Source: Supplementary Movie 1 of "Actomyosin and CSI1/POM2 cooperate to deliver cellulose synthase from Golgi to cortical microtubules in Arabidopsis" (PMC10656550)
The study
The authors use live-cell imaging of Arabidopsis seedlings, with mutants and inhibitors, to study how cellulose synthase complexes leave the Golgi on their way to the plasma membrane. STELLO proteins (STL1, STL2) are Golgi proteins needed for assembling these complexes.

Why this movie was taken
It is part of the basic description of where STL2 is found. Besides the ring-shaped Golgi, GFP-STL2 also labels smaller compartments, whose identity was to be tested. Filmed is an epidermal cell, by default in the basal region of a 4-day-old dark-grown hypocotyl, with no stated treatment. Green: GFP-STL2 (own promoter; line made in the stl1 stl2 double mutant). Magenta: mCherry-TUA5, a tubulin marker for cortical microtubules. Single merged panel, spinning disk confocal; a yellow arrow marks one small green compartment. The printed clock runs from 0 to 30 s over 7 frames (about 5 s apart if evenly spaced). Scale bar 2 µm.

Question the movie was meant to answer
How do the small GFP-STL2 compartments relate to cortical microtubules, in position and over time?

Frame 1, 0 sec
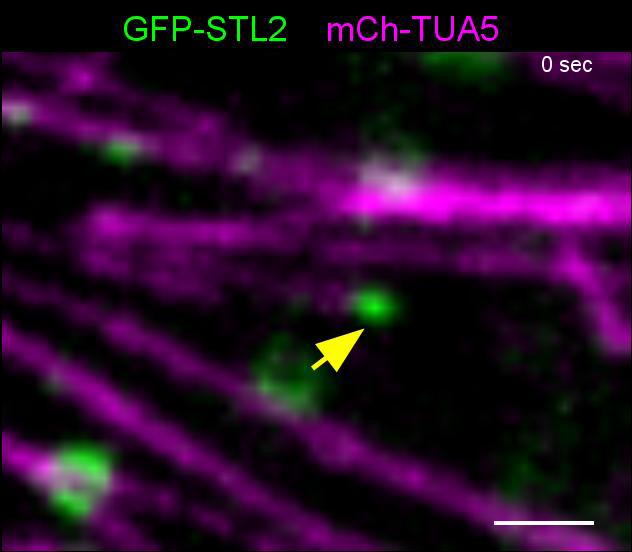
The epidermal cell builds its wall with cellulose synthase complexes, which are assembled in the Golgi with help from STELLO proteins and then carried to the plasma membrane. Just beneath that membrane, cortical microtubules guide where the complexes are inserted and how they move. Earlier work also found small cellulose synthase compartments (SmaCCs/MASCs) that tether to cortical microtubules and can ride their shrinking ends. The movie can test whether the small STL2 compartments behave the same way. A chance overlap should dissolve as cytoplasmic streaming carries the compartment off, whereas a tether should keep it with the microtubule, even if that microtubule grows or shrinks.

At this moment STL2 occupies two kinds of structure. Golgi bodies show as rings about 1.3 µm across, the clearest overlying a microtubule, with a fainter one nearer the marked compartment. Smaller, compact STL2 bodies also lie in the cortex, several of them along a microtubule track where GFP-STL2 and TUA5 overlap. The marked compartment is bright and has no resolved lumen. It sits beside a weak TUA5 signal, possibly the end of a thin microtubule, with almost no tubulin on its other side. One frame cannot separate attachment from coincidence, and the compartment's identity remains open: it could be a vesicle cluster, a trans-Golgi fragment or a SmaCC.

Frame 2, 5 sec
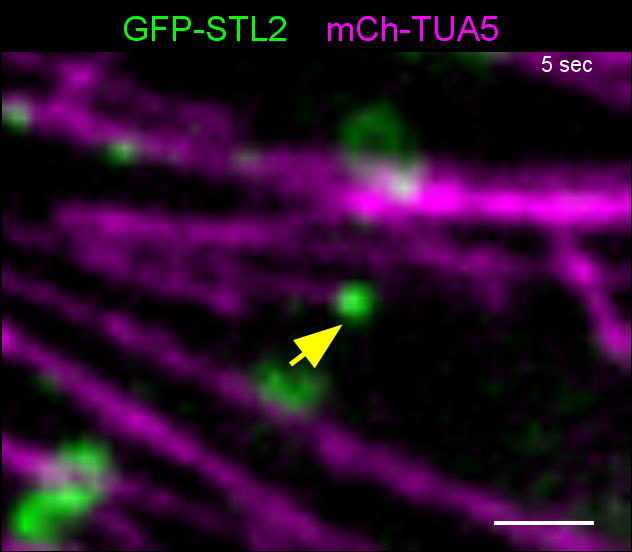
The marked STL2 compartment moves about 0.4 µm in 5 s (roughly 5 µm/min), back toward the thin TUA5 strand it sat beside, and now lies on that strand's visible end with almost no tubulin on the far side. That is what a compartment held on a shrinking microtubule end would do. The speed is in a plausible range: Arabidopsis plus ends have been measured shrinking at about 19 µm/min and minus ends at about 1.4 µm/min (PMC5443160). It is more than ten times faster than cellulose synthase complexes move in the plasma membrane (about 0.3-0.4 µm/min; PMC6161165), so synthesis-driven motion is unlikely. The strand end itself has pulled back only slightly, so one step could still be slow drift or actin-based movement.

A second TUA5 strand has a visible tip too, and this one advances about 0.6 µm toward the compartment, as a growing microtubule would. It still ends about 2 µm short.

Whole-cortex drift is unlikely, because the small STL2 bodies along the neighbouring microtubule track barely move, consistent with tethering to a stable lattice. Golgi bodies behave differently: a second bright STL2 structure now abuts the brightest Golgi, probably carried in by streaming. Against the thick bundle a Golgi ring is now well resolved, with a brighter compact STL2 spot at its edge where it meets the microtubules, so the overlap there is partly Golgi.

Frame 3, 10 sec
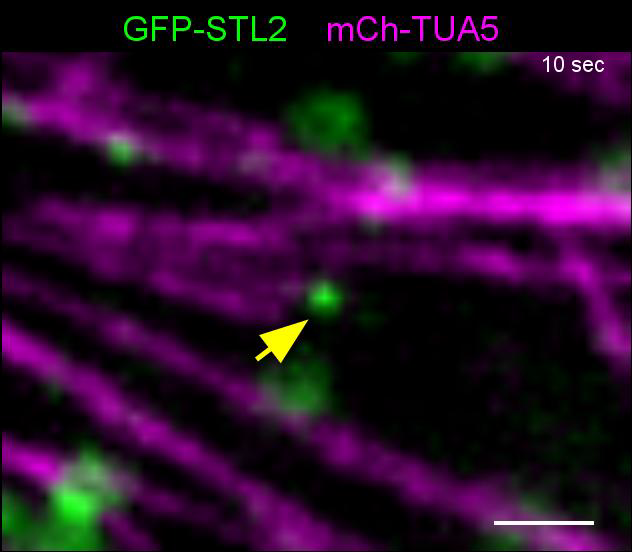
The microtubule under the marked STL2 compartment is shortening, and the compartment stays on its end. The compartment retreats about 0.6 µm in 5 s (7-8 µm/min, a little faster than before), and the end of the TUA5 signal on its track pulls back by about 0.7 µm to the same place. Tubulin that was present where the compartment has just been is now mostly gone. A second step in the same direction, matched by loss of the microtubule, fits coupling to a depolymerising end better than free diffusion. Actin is not labelled, so the source of the force is not shown. The neighbouring strand does the opposite, its tip growing another 0.8 µm or so to within about 1 µm of the compartment.

A Golgi ring moves about 1 µm off the thick bundle, leaving its compact STL2 spot on the microtubules. A thin bridge of STL2 still links ring and spot, as if Golgi membrane were being drawn out between a moving Golgi and a microtubule-held end. Overlap of two separate structures could look similar. The Golgi body nearest the marked compartment hardly shifts, and small STL2 bodies on the neighbouring track stay put, which argues against a shared flow.

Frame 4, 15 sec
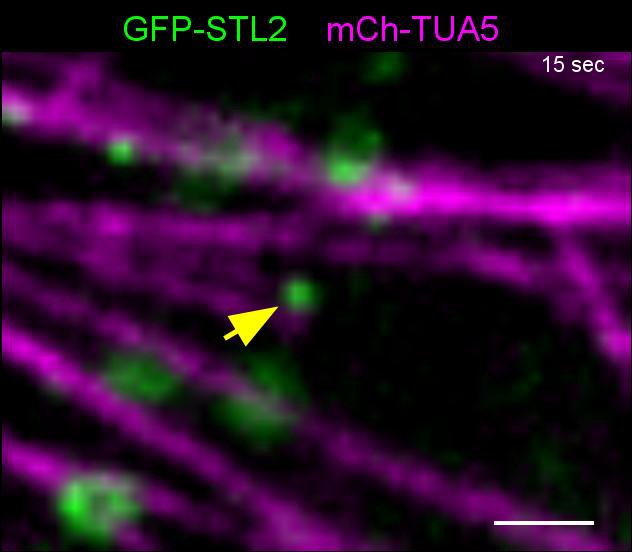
The marked STL2 compartment takes a third step along nearly the same line, about 0.5 µm in 5 s (6 µm/min), giving roughly 1.5 µm in 15 s. The shortening TUA5 strand retreats by almost the same amount, so its end is again at the compartment, and the path left behind holds almost no tubulin. Such sustained, matched travel is what riding a depolymerising microtubule end looks like, as described for SmaCCs/MASCs. TUA5 ahead of the compartment has also dimmed, so the strand is faint here.

The growing neighbour advances about another 0.5 µm and its tip draws level with the compartment, passing a little over 0.5 µm to one side. This is the small TUA5 patch now next to the compartment. The two ends move in opposite directions past each other, so the patch belongs to a different microtubule from the one being lost.

Golgi bodies follow other paths. A Golgi is again beside the spot on the thick bundle, either the ring swinging back by about 0.8 µm or another arriving, and a diffuse one covers part of the neighbouring track. The Golgi near the compartment, nearly still before, now shifts the same way as the compartment and straddles a microtubule, so local flow may contribute to Golgi movement. Meanwhile the compact STL2 bodies on the track and bundle hold position as Golgi pass, strengthening the case that they are tethered.

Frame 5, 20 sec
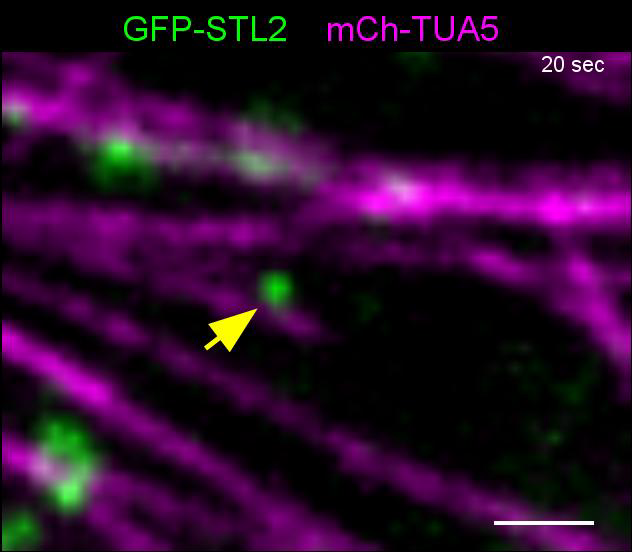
The marked STL2 compartment makes a fourth step in the same general direction, about 0.5 µm in 5 s (6 µm/min), for a total near 2 µm. The shortening TUA5 signal on its own track retreats with it again, and tubulin that lay where the compartment was 5 s ago has almost disappeared. The signal ahead is dim, so the match is looser here, within about 0.2 µm, but end-tracking still describes it best.

The TUA5 strand that now extends up to 1 µm beyond the compartment is the growing neighbour. Its tip has gone forward another 0.4 µm or so, and it runs about 0.5 µm to the side of the compartment's path. One microtubule is therefore lengthening past a compartment that is going the other way with a shrinking one. The compartment is not simply adrift, although actin, which is unlabelled, could still contribute.

The Golgi around it rearrange: the two nearest are gone from their positions, and Golgi signal now surrounds two of the small bodies on the neighbouring track. If these are the Golgi seen on or near that track 5 s ago, they jumped roughly 2 µm, as streaming would cause. The two small bodies are brighter than before and a continuous bridge of STL2 joins them, which could be drawn-out Golgi membrane or overlapping structures. The spot on the bundle holds position after its Golgi has left.

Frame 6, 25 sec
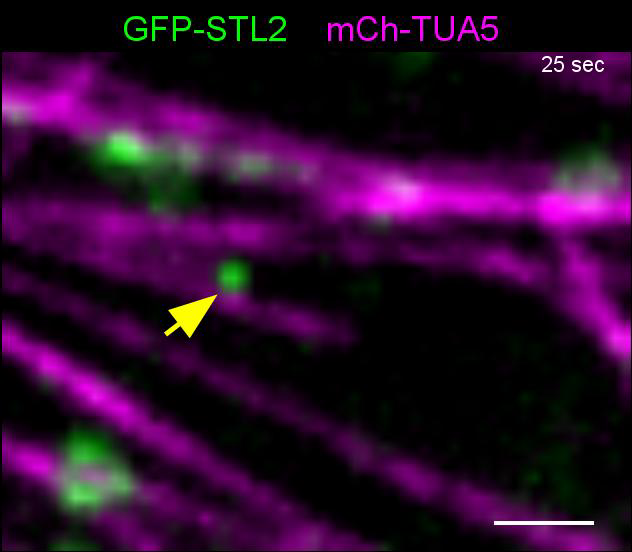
The marked STL2 compartment speeds up, covering about 0.9 µm in 5 s (near 11 µm/min), still in the same general direction, for a total near 3 µm. The shrinking TUA5 edge on its track falls back about 0.7 µm and again ends at the compartment, with almost no tubulin just behind it. The faster step partly closes the small gap left 5 s earlier, as expected if the compartment is held to the end with some slack.

The neighbouring TUA5 strand does the opposite: its tip advances about another 0.6 µm away from the compartment. Repeated advances at about this rate, close to published plus-end growth in Arabidopsis (about 7 µm/min; PMC5443160), fit real growth rather than a focus change. The compartment is therefore not riding that tip; it stays about 0.5 µm to one side, with the shrinking microtubule. Actin transport is not formally excluded, but would have to match the microtubule's loss step for step.

Golgi bodies again go their own way: the bright ring shifts about 0.5 µm in the opposite direction, and another appears over the thick bundle. Golgi-like signal still hangs beside the small bodies on the neighbouring track, and STL2 continues to link them, yet those bodies and the one on the bundle stay put. Shared flow explains neither behaviour.

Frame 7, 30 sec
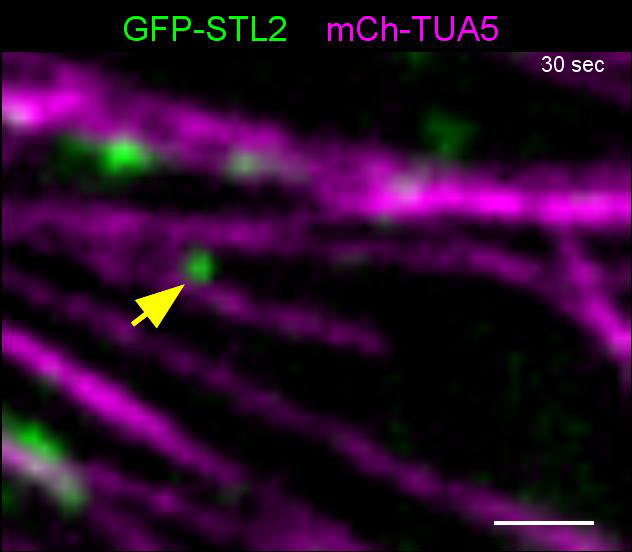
The marked STL2 compartment completes a sixth step in the same direction, about 0.7 µm in 5 s (8 µm/min). It has now travelled roughly 3.6 µm in 30 s without a visible pause or reversal. The TUA5 edge on its track recedes by about 0.6 µm with it and still ends at the compartment. Over the whole period this microtubule has lost a little over 3 µm, and the compartment has stayed within about 0.2 µm of its end at every time point. That is strong evidence for tracking of a depolymerising end. What couples the two, and whether unlabelled actin helps, is not shown.

The neighbouring TUA5 strand extends another 0.6-0.7 µm the opposite way. It has grown throughout, and the compartment clearly does not follow that tip.

The bright Golgi ring shifts about 1 µm, and the Golgi over the thick bundle has left. Compact STL2 bodies persist along the microtubules. The two on the neighbouring track are no longer joined and are brighter than at the start, one with a short tail along the microtubules. A Golgi-like structure has reappeared off the bundle, linked to the compact spot by a strand of STL2. These are possible signs of Golgi membrane being held and drawn out at microtubules, although separation of a new body is not cleanly resolved. Small STL2 compartments thus show both SmaCC/MASC-like behaviours, stable association and end-tracking, though their cargo is untested here.

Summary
Cellulose synthase complexes are assembled in the Golgi with STELLO's help, then carried to the plasma membrane, where cortical microtubules guide their delivery. STL2 marks both Golgi rings and small compact bodies here, and the two behave differently. From 0 to 30 s, Golgi bodies shift, leave or arrive within single 5 s intervals, as expected from streaming. Several small STL2 bodies instead hold position on a neighbouring microtubule track and a thick bundle throughout, probably tethered there.

The marked compartment travels about 3.6 µm in 30 s, averaging 7 µm/min, in one general direction without a visible pause or reversal. The microtubule it sits on shortens with it: the end of the TUA5 signal on its track retreats a little over 3 µm and lies within about 0.2 µm of the compartment at every time point. A second microtubule, about 0.5-0.7 µm to the side, grows the opposite way from the start, also near 7 µm/min. Its tip passes the compartment at about 15 s, and the compartment does not follow it. Small STL2 compartments thus resemble the SmaCCs/MASCs known from earlier work, which pause on cortical microtubules and move with depolymerisation (PMC3952479).

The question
Largely answered. Small STL2 compartments lie on cortical microtubules in two ways. Stable association is clear: compact bodies keep their places on the track and bundle from 0 to 30 s while Golgi move past. Tracking of a shrinking end is strongly supported for the marked compartment: tubulin is present ahead of it and almost absent behind it in all seven frames, and the boundary moves with it. The strand that lengthens beside it is a different microtubule. The speed is slower than the mean plus-end shrinkage measured in Arabidopsis cotyledons (about 19 µm/min) but well above minus-end shrinkage (about 1.4 µm/min; PMC5443160), so the movie does not settle which end it is. Actin is unlabelled, so a contribution from it is not excluded. One moving compartment cannot show how common this is, and the movie does not test whether it carries cellulose synthase.

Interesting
First, Golgi passage may leave STL2 membrane on microtubules. At 10 s a Golgi moving off the bundle stays linked by a thin STL2 bridge to a compact spot that then remains there. On the neighbouring track, Golgi signal covers small bodies at 15-25 s, a bridge joins two of them at 20-25 s, and both are brighter by 30 s than at the start. Other recordings of this study show Golgi drawing out STL2 tails that break and leave a compact body. Here overlap is still possible; low to moderate confidence. Faster volumetric imaging or photoconverting single Golgi would test it.

Second, the compartment stays with a shrinking microtubule while a growing one passes close by. It may prefer shrinking ends or simply never touch the neighbour, which stays about half a micrometre away; low confidence. Labelling growing ends with EB1, and imaging many encounters, would show whether it ever switches. Oryzalin and latrunculin B would separate microtubule from actin dependence.

Third, the marked compartment stays compact throughout, without visible splitting or dispersal. Its STL2 signal falls by roughly a third, which bleaching or focus could explain, so STL2 probably persists on it during transport; moderate confidence over 30 s. Longer three-colour imaging with cellulose synthase would show whether STL2 is lost before delivery.

